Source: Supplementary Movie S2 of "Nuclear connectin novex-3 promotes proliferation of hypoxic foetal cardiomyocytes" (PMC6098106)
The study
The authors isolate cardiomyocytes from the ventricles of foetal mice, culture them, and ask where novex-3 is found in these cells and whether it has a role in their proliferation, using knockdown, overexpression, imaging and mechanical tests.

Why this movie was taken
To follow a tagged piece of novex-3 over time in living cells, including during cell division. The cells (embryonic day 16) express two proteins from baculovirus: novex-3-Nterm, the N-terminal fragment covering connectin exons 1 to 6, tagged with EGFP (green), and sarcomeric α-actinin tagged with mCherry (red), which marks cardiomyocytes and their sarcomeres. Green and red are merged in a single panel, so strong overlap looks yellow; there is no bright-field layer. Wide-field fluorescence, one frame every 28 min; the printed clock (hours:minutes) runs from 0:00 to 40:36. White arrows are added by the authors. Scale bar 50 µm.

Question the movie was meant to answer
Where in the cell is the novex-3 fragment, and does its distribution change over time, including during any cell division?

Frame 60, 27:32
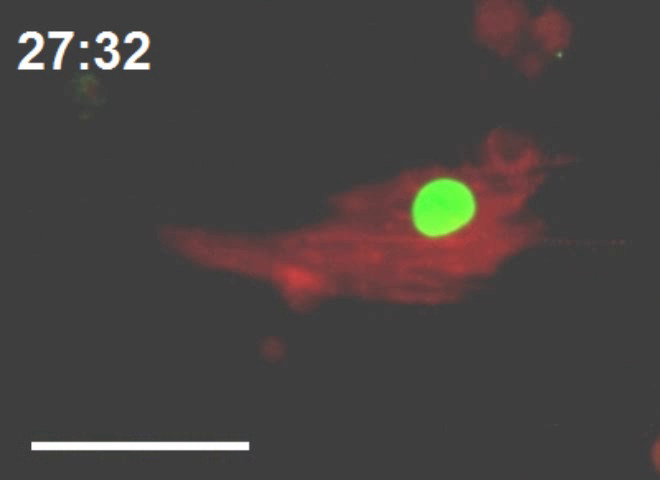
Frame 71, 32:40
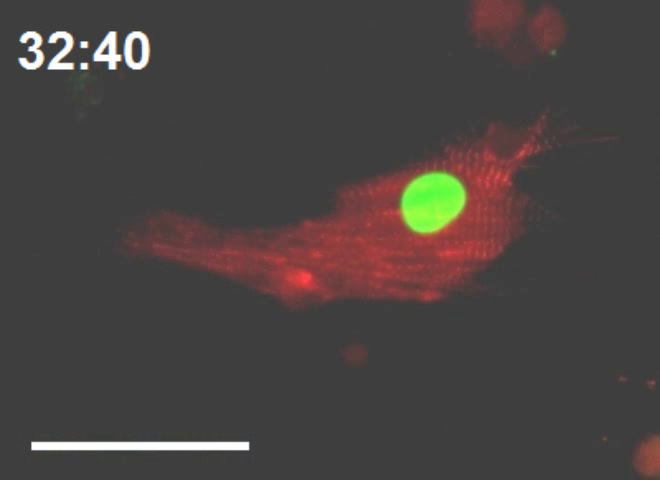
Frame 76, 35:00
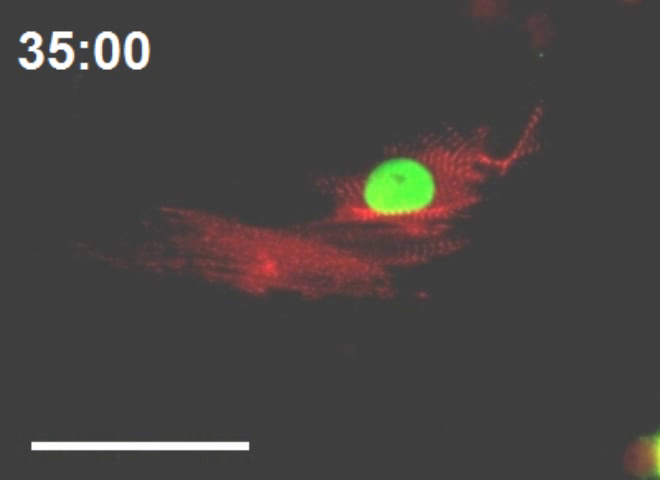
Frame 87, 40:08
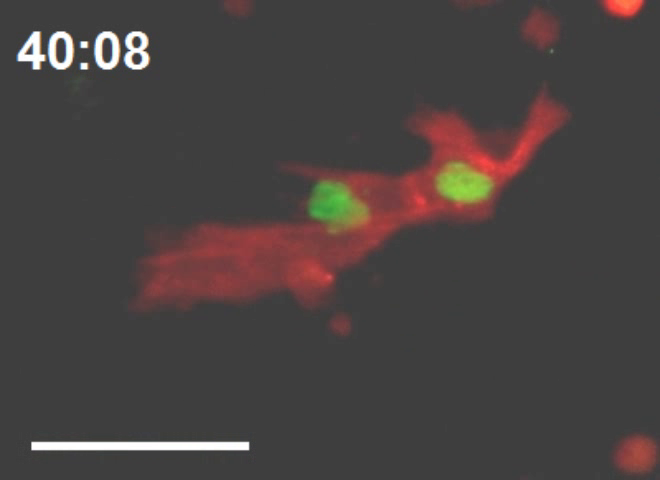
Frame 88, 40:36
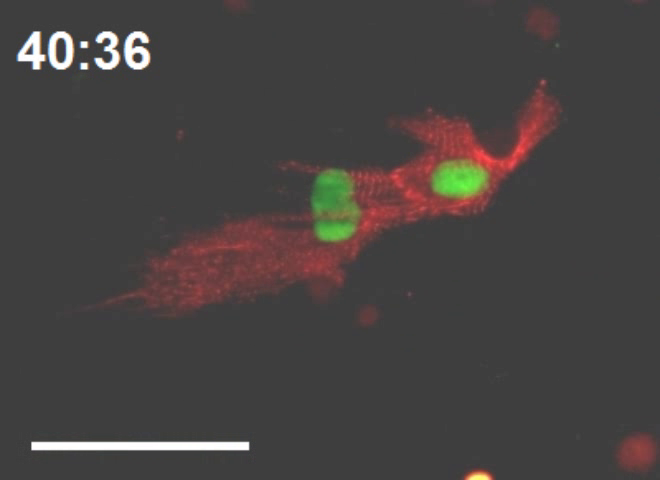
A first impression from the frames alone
The novex-3 fragment leaves the nucleus at division and is rapidly cleared back into both daughter nuclei. Frames: EGFP is confined to one nucleus at 38:16, fills the cytoplasm at 38:44 to 39:12, marks two nuclei at 39:40, and is almost absent from the cytoplasm by 40:08. Established: nuclear proteins that are not bound to chromosomes disperse at envelope breakdown and return by import. Inference: for a fragment of a Z-disc protein, such fast clearance after some 38 h of nuclear residence suggests active import plus nuclear retention rather than passive equilibration. The daughters look dimmer than the saturated mother nucleus, so some fragment might also be lost during mitosis. This cannot be quantified here.

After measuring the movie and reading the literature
Muscle-protein piece re-enters both nuclei after division
In the one dividing foetal mouse heart cell filmed, a tagged piece of the muscle protein novex-3 spills out of the nucleus and is concentrated again in both new nuclei within about two hours; this is real, but the authors report it and other proteins that carry a nuclear address tag do the same.

Before a mammalian cell divides, its nuclear envelope comes apart and soluble nuclear proteins mix with the cytoplasm. When envelopes reform around the two chromosome sets, proteins with an import signal are pumped back. The first reader saw this for a tagged novex-3 fragment and proposed active import with retention.

What is untested comes first: the movie holds one division (1 of 1), and I found no signal mutant, photobleaching or mitotic GFP-alone control in the paper. So the cause is inferred.

The event is real. In the green-only movie the nucleus is bright at 38:16; at 38:44 and 39:12 no nucleus remains and the cell is dimly green (mean 13 to 14 grey levels). At 39:40 two nuclei appear at 51 to 58, with 4 in the nearby cytoplasm; at 40:08 they reach 115 to 144 with 1; at 40:36 they are at 104 to 163 over a cytoplasm at the display floor. At 39:12 two spots about 21 um apart are darker in both green and red; I infer that these are the chromosome sets.

Several measurements limit the reading. The mother nucleus is 65% saturated and the late background is clipped. Total green more than halves, then rises 76% while red falls, so exposure alone is not the reason; but 4 to 7 hidden grey levels per pixel would explain it. Loss of fragment during mitosis therefore cannot be judged.

Ordinary import of a protein with a nuclear localisation signal is the best explanation, about 85% likely. Speed is not the argument, because images 28 min apart cannot separate import from diffusion. Concentration is: in 11 of 11 early interphase frames with an unclipped background the nucleus is at least 37 times the cytoplasm, which passive equilibration cannot give. Entry with nuclear binding remains possible. The paper adds that signal-bearing fragments are nuclear and three others cytoplasmic, though those are much larger.

The authors report all of the observation: in the text, in Fig. 6a, which prints these frames and a later one, and in the movie legend. Fig. 6b supports it for full-size novex-3 in single fixed cells per stage, but there much signal is still cytoplasmic at cytokinesis, so return may be slower or less complete than for the fragment. Elsewhere, GFP with an import signal returns to nuclei after division in HCT116 cells and PCNA makes the same cycle. The observation is correct and already published; the mechanism is partly supported; retention and loss stay open.

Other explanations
(1) Passive entry (32.6 kDa fragment plus EGFP about 27 kDa, near the pore limit) with nuclear binding: also concentrates protein; not excluded. Against, weakly: no chromosome coating seen and dark spots at 39:12, but binding could be off in mitosis and alpha-actinin is low in the spots too. About 12% as main cause; perhaps 25% as a contributor. (2) Passive equilibration alone: predicts similar levels; contradicted by the at-least-37-fold excess. Under 3%. (3) Destruction of the cytoplasmic pool with new synthesis: the dip and rise of totals would fit, and the falling red total shows that exposure alone is not the reason; but 4 to 7 clipped grey levels per pixel are enough. About 5%. (4) Bleed-through or merging artefact: the sequence is in the green-only movie; display clipping still spoils ratios and totals. (5) EGFP itself: three other EGFP fusions are cytoplasmic, but they are 146 to 206 kDa, not size-matched.

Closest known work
Nearest: PMC6098106 (source, opened in passages): the same event in the same cell; nothing is left as new in the observation. PMC6286407 (opened in passages): GFP-NLS followed back into nuclei after division in HCT116 cells (control n = 29), delayed when envelope-sealing factors are silenced; same behaviour, different protein and cell. PMC11461051 (opened in passages): review; PCNA spreads at envelope breakdown and is nuclear again at M to G1. PMC5023730 (opened in passages): review; reversal of breakdown within 30 to 90 min, in line with two nuclei seen 84 min after frame 83. PMC13761373 (opened in passages): NLS-GFP imaged around mitosis in mouse fibroblasts, about blebs, not return kinetics. The earlier work on titin's N-terminal NLS (source reference 17) is known to me here only through the source; searches did not return it. Left over: only an unquantified question of loss or retention.

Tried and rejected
Integrated green to test loss: rejected, saturated start, clipped background, totals fall then rise 76%. Debris as brightness standard: rejected, it moves or sits near the floor. Nuclear:cytoplasmic ratio during division: only qualitative because of clipping; a lower bound was obtained in early unclipped interphase frames. Automated dark-spot search: 2 of 18 hits lay inside the cell; the others, in clock digits and scale bar, were dropped. Second division in the field: none; the same detector finds this cell's daughters. Literature searches on titin NLS and nuclear-pore kinetics gave no direct match.

